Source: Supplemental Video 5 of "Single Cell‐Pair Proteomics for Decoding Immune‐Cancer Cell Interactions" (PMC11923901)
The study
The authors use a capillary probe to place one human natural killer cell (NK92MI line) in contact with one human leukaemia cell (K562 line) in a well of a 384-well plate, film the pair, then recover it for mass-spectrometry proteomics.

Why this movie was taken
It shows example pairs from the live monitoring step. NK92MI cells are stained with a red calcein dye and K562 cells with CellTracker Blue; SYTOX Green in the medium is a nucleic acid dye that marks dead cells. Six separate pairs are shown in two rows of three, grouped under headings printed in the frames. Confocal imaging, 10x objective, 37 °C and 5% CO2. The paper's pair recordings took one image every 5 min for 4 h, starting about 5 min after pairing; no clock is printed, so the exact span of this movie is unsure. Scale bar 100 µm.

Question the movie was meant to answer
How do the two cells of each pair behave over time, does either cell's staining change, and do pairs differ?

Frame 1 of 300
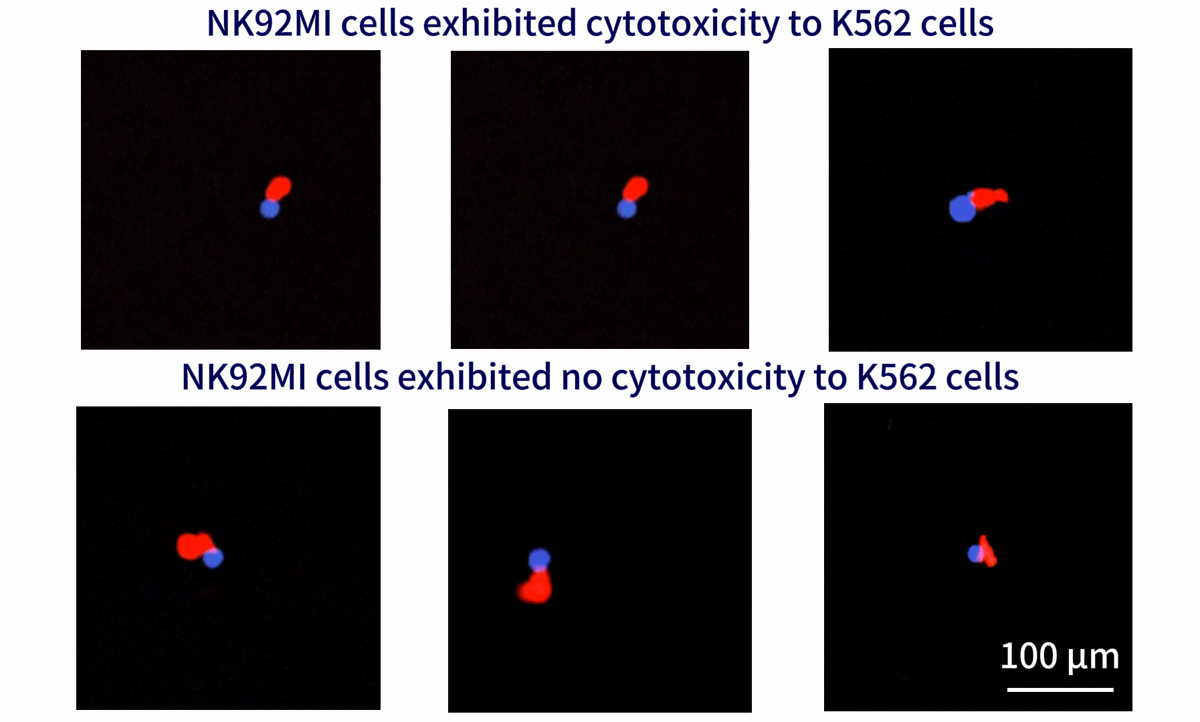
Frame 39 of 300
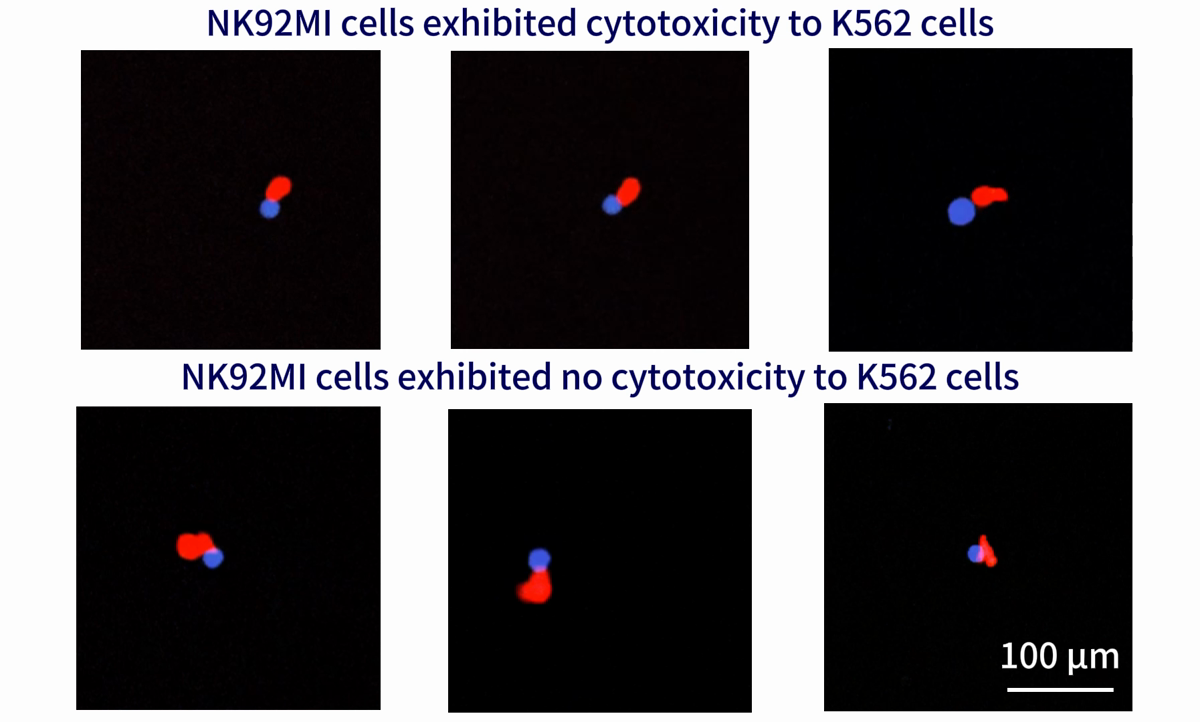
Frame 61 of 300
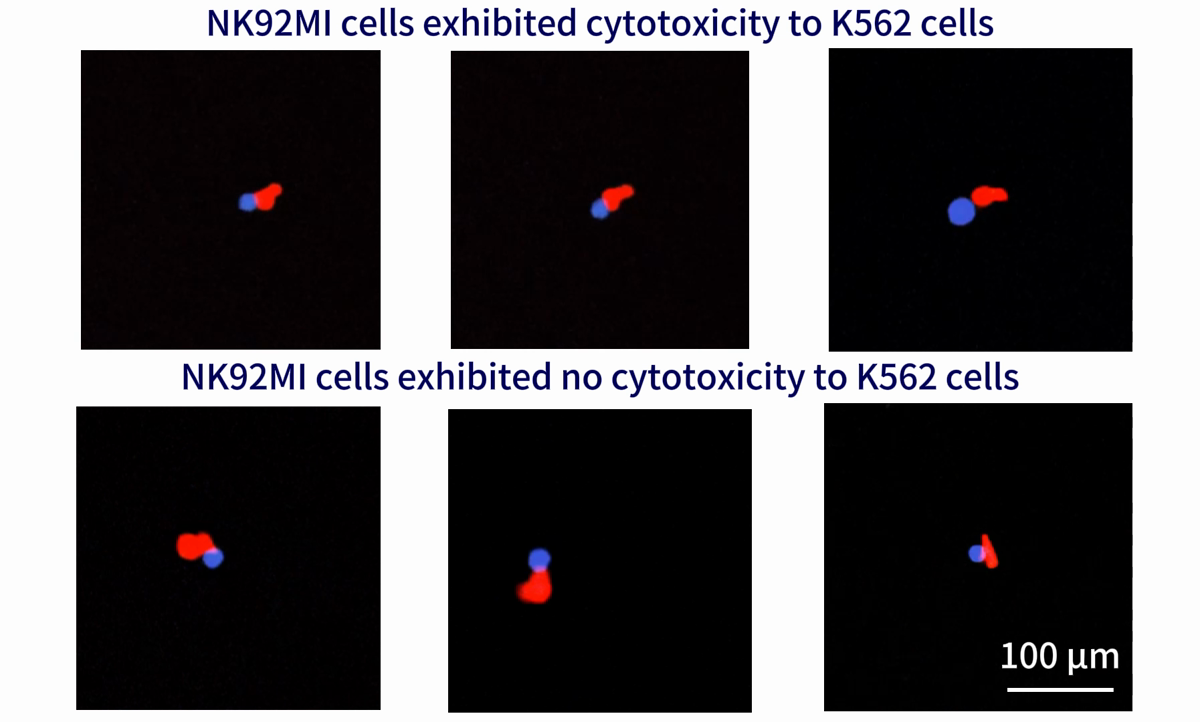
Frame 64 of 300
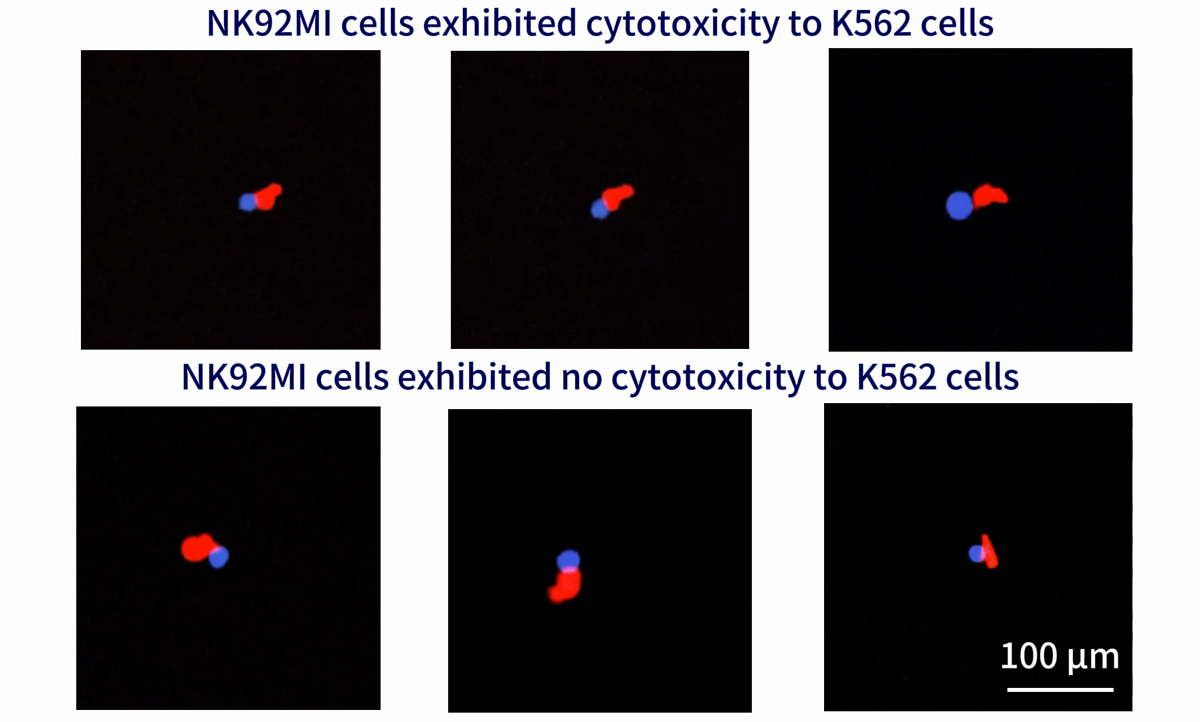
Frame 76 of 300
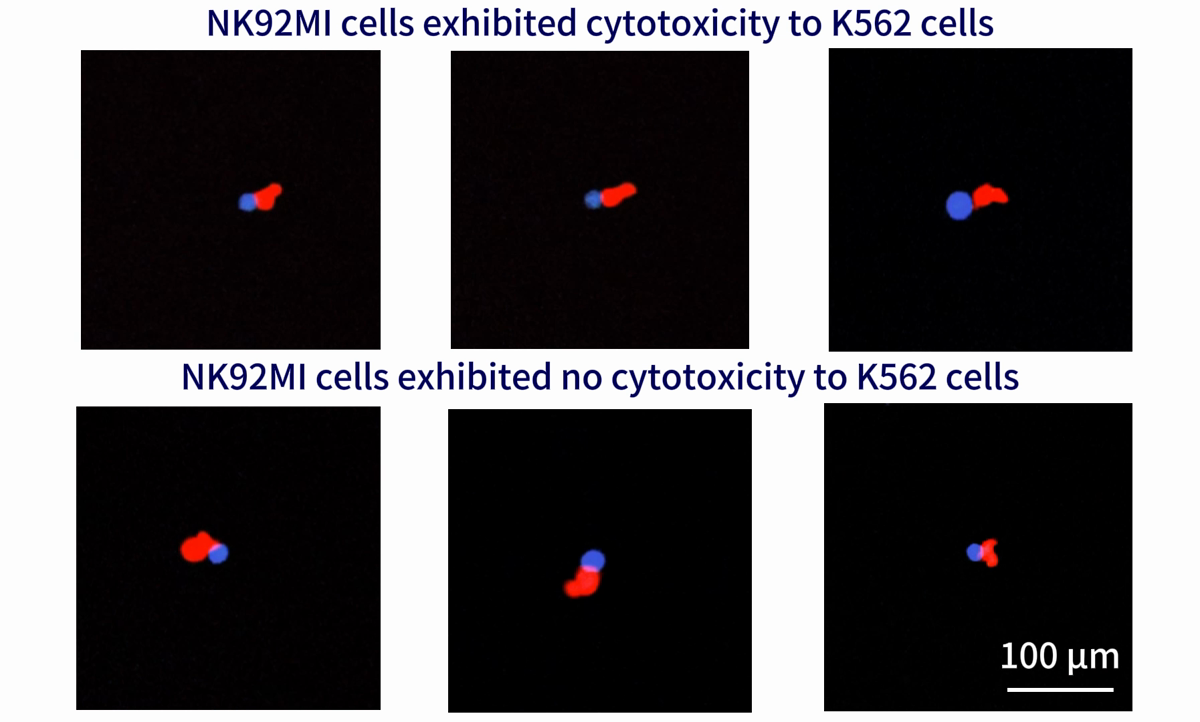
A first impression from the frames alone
Two of the six example pairs are one encounter shown at different speeds. The first pair goes through the second pair's poses, target dimming, SYTOX gain, NK rounding, gap and small speck in the same order but later, with matching background noise (seen). The movie therefore shows two independent kills, not three. The slower panel could be misread as a later death, so any kinetic or frequency comparison between examples would be wrong. Assembly error is the likely cause (inference).

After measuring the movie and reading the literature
One filmed kill is shown twice
The first two of three "killing" examples in this video are the same recording of one natural killer cell and one leukaemia cell, played at two speeds, so the video shows two separate kills, not three.

What could not be tested comes first: raw files and well identifiers are not available, so why the repeat exists is unknown. That it exists is clear.

The movie presents three encounters in which an NK92MI cell kills a K562 cell. The first two are one encounter. In both, a blue target sits under a red NK cell; the NK cell stretches, the target dims, SYTOX Green enters, and the NK cell rounds up beside the corpse. Similar kills can look alike, and even neighbouring moments of this one reach an image correlation of 0.99, so shape alone does not decide.

Two other tests do. The 14 image changes in the first panel are a straight-line rescaling of the first 14 in the second (1.2955-fold slower, largest error 0.57 frame), with the same irregular steps. And after correcting an 11-pixel difference in cropping, the faint noise in the empty background matched in 15 of 15 states: mean r 0.87 for corresponding states, at most 0.044 for the 270 others (0.096 at worst over 12 filter and colour settings). Noise is fresh in every acquisition, so these are the same images. Of 15 panel pairs only this one matched (0.864; next 0.195). One measurement went the other way: an early noise test found nothing, because its 4-pixel shift range could not reach the 11-pixel offset.

Hence SYTOX overtakes blue at frame 234 in one panel and 181 in the other only because of playback speed. The third panel has a larger target and a different death, so the movie holds two kills.

The passages I read, Fig 3 and the full supplement text do not mention the repeat, and a search found no correction. In Fig S6 I recognised this pair once among 24 cytotoxic tiles, so the reported 24 kills in 100 pairs are not shown to be affected. An editing slip is likeliest, by inference.

A side result, by eye and unmeasured: in Fig S6 this pair's "1 h" tile shows the SYTOX-positive state and its "2 h" tile an earlier blue state, the reverse of the movie. The third pair starts in row 4 column 6, but its last movie image matches the 2 h tile of column 5, and Fig 3c joins column 1 early with column 6 late. All 3 positions followed looked misordered; the other 21 were not followed. Until checked against raw files, neither source should be used for per-pair timing. There is no new biology here.

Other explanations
(a) Two different pairs behaving alike. For: kills look similar, and neighbouring states of even one pair reach r 0.99. Against: noise r 0.87, 15/15 states. <0.5%.
(b) Fixed camera or encoder pattern. Against: each panel's mean was removed, non-matched states average -0.05, and 14 of 14 other panel pairs stay at or below 0.195. <0.5%.
(c) One recording shown twice on purpose. Against: no such statement in the headings, the paper passages read or the supplement text. Cannot be tested from the pixels. 5-10%.
(d) T3 is also the same pair. Against: noise r at most 0.066, first K562 area 626 px versus 317 and 326 px, different death sequence. <1%.

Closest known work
Nearest paper opened: PMC11923901 (source; passages, Fig 3, supplement). Same movie; the repeat is not mentioned in what I read, and one search for a correction returned none. Left as new: only the note that two panels are one recording, and the unmeasured Fig S6 order problem. Not opened, search abstracts only: PMC12505991 (journal screening for image duplication, general) and PMC4820656 (single NK cells in microwells, about 75% of resting NK cells non-cytotoxic to K562; no bearing on the repeat).

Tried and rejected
Noise test with only +/-4 px shift: no match; the crops differ by about 11 px; registering on cells first gave the match. All-pair test: first run printed nothing, lighter rerun worked; its highest non-duplicate value, B2-B3 0.195, sits at a wrap-around edge shift and was not pursued. Clock: assuming 5 min per held step, T2's SYTOX state falls at 120 min and T3 ends at 120 min, which fits the proposed Fig S6 reading; but no clock is printed, and T3's SYTOX entry would then be at about 75 min. Inference only. Inflation of 24/100: no second copy seen, by eye only. Fig S6 misordering: not measured, since tiles were viewed only as pictures.

